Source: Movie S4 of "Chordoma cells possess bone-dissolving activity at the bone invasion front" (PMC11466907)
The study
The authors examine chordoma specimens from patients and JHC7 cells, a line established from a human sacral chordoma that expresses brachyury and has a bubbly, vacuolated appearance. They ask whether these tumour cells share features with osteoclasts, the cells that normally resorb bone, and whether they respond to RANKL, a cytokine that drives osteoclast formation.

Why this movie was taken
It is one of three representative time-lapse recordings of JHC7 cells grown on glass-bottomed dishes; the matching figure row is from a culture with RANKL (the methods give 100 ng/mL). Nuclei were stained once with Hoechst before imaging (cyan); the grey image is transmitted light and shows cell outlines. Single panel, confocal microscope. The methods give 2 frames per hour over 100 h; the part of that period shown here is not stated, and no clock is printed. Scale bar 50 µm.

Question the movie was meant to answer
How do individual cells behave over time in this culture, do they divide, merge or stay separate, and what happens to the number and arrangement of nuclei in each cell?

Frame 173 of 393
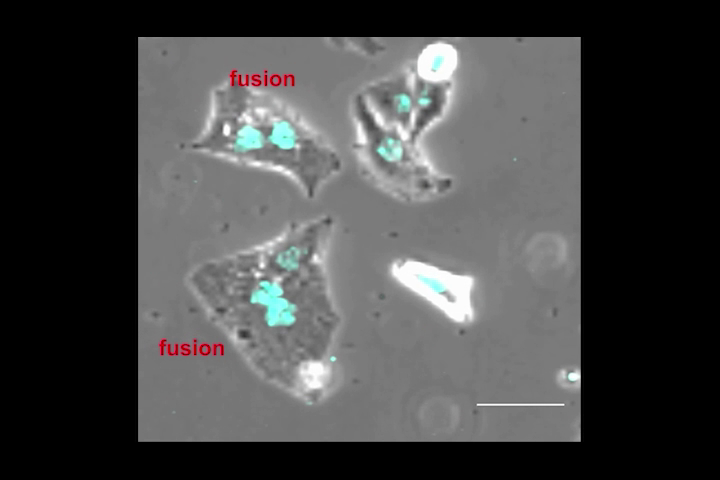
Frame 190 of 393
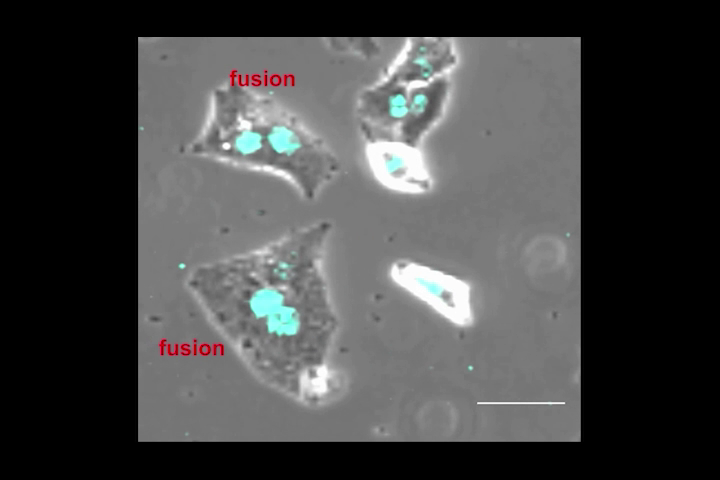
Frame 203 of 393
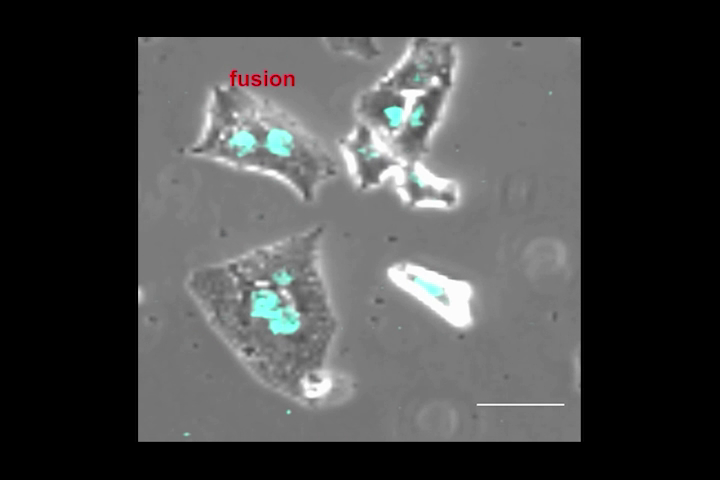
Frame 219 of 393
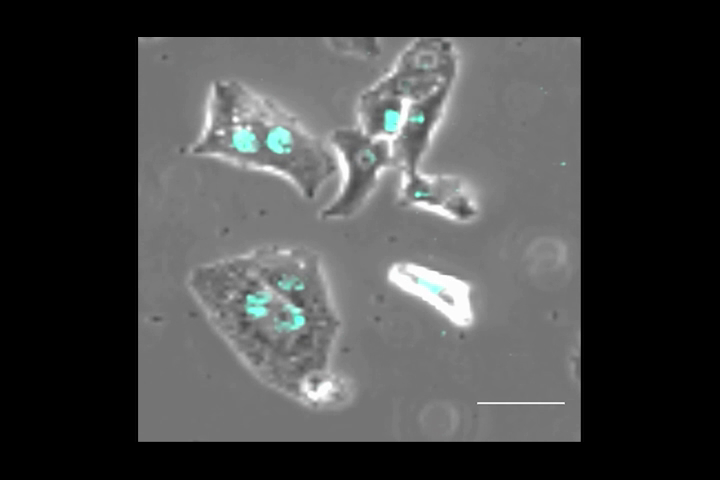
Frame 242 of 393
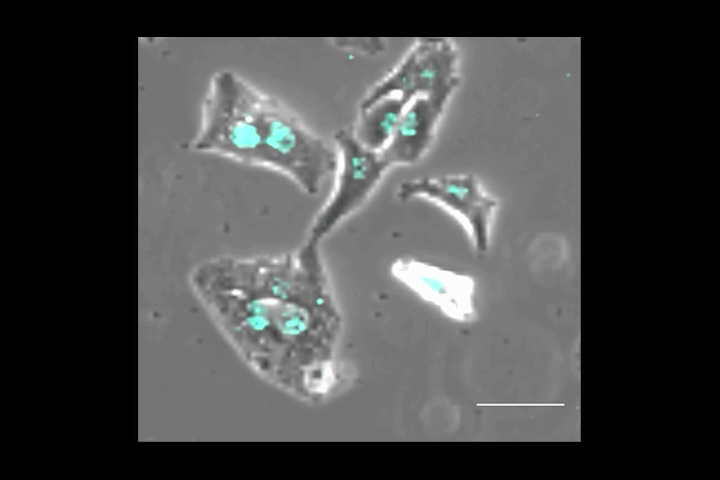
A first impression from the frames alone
An apparently merged third cell rounds and goes through mitosis alone. Seen: its border with the binucleate cell becomes untraceable after about 173. At 279-290 it nevertheless contracts into a refractile sphere around its own Hoechst signal and then gives two small nuclei, while the neighbouring pair stay flat and interphase-like. Established: nuclei sharing cytoplasm usually respond together to mitotic factors. Inference: it kept its own membrane, lying over, under or partly inside the binucleate cell. A partly invaded (entotic) cell is a creative possibility. Static images would have counted it as a trinucleate cell.

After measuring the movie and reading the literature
Seemingly merged tumour cell divides on its own
In one movie, one chordoma cell that seems to melt into a freshly fused two-nucleus neighbour later rounds up and divides alone, which suggests, without proving it, that it was lying over or under that cell and had not fused with it.

The tests that would settle this, a z-stack, a membrane label and a cytosol-mixing test, cannot be run on this file. What follows rests on one event in one of three live-cell movies.

Human chordoma cells in this RANKL culture fuse, and the movie labels two such events. A third cell reaches the lower fused pair from above and appears to join it. From about f167 to f209 its border is ambiguous: a line filter beats matched border-free cytoplasm in 9 of 14 images. A still image could be read as a trinucleate cell. Yet at f277-297 a single body with its own Hoechst signal rounds into a bright sphere for seven images, and two small nuclei follow. It resembles the 3 of 3 other mitoses inspected in this movie. The flat cell's outline stays within its usual scatter along 6 of 6 rays, and its two nuclei do not visibly condense or divide.

The first reader's "untraceable" border does not last. In 19 of 20 images from f212 to f274 a line lies between the third nucleus and the pair. Over the same hours the pair's nuclei, previously touching, move from 24 to 36 px apart and their signal roughly halves; both recover as the cell rounds and divides. An overlapping body would explain this, but that is inference. The line filter is weak, winning only 5 of 7 images where the border is plain. The upper fused pair dips briefly at the same onset, and later parts its nuclei without any third cell dividing there.

I favour a separate cell spread over or under its neighbour (about 80%). Shared cytoplasm is unlikely. Partial invasion remains possible, since division inside host cells is known, but the sphere sits in an open notch with no vacuole. The daughters then spread until no clear border is detected; whether they fused is unknown.

S3 has no third cell. In S5 at least two cells round alone against a giant cell, but with visible borders beforehand.

The source paper does not describe or label this cell, so nothing here shows that its fusion counts are wrong. The point is narrow: in this one case, loss of a visible border was followed by behaviour of a separate cell. Neighbouring nuclei mistaken for multinucleation are already documented in retinal epithelium by 3D imaging. This is one live example of that known pitfall.

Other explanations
1. True fusion, then asynchronous mitosis in one cytoplasm (about 6%). For: ambiguous border at f167-209; no mixing test. Against: line before mitosis in 19 of 20 images, one compact body rounds, flat outline steady, pair nuclei not visibly condensing.

2. Partial, entosis-like invasion (about 10%). For: pair nuclei are parted; division inside hosts is known. Against: the sphere sits in an open notch at the edge, no enclosing vacuole or crescent nucleus is seen, both daughters persist. Not excluded without depth.

3. Transient fusion or narrow bridge, then separation (about 4%). Osteoclast fission is known but goes through thin tubes, not seen here.

4. Focus or display artefact. Cannot explain rounding and two daughters. Focus may explain some dimming: the upper pair dips at f219-225, although background sharpness is unchanged at 6±1.

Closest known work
PMC12383598 (opened), nearest: in damaged retinal pigment epithelium, seemingly multinucleated cells are often single cells with displaced neighbouring nuclei, and 3D is needed to avoid misreading fusion. Same lesson; differs in being still images of another tissue. What is left as new: one live case in a chordoma line where a later mitosis shows the apparently merged cell acting separately.

PMC10907354 (opened): review; some entotic inner cells divide inside hosts (9% MCF7, 0.8% MCF10A) and some escape. No enclosure is shown here.

PMC5505699 (opened): mitosis drives entosis in adherent cells. Here apparent merging precedes mitosis and no engulfment is shown.

PMC3349023 (opened): osteoclasts fuse and split; osteoblasts pass under their tubes. Different mechanism.

PMC2669054 (opened): in myxofibrosarcoma lines almost all multinucleation came from failed cytokinesis; one apparent fusion.

That nuclei in shared cytoplasm tend to enter mitosis together is established knowledge, not looked up.

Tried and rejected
Automatic footprint segmentation filled the field and gave one constant value; replaced by edge rays, where one ray misread at f258 and f368. The first line-filter null used a different search from the real strip; replaced by a matched null, which weakened the claim of a border at f167-209 and showed weak sensitivity (5 of 7 on the visible border). Nuclear separation as a specific mark of a wedging body was downgraded, because the upper pair separates too. Hoechst totals come from rendered, partly saturated overlays, so they are relative only. Searches for mitotic synchrony in fused mammalian cells gave nothing directly usable.

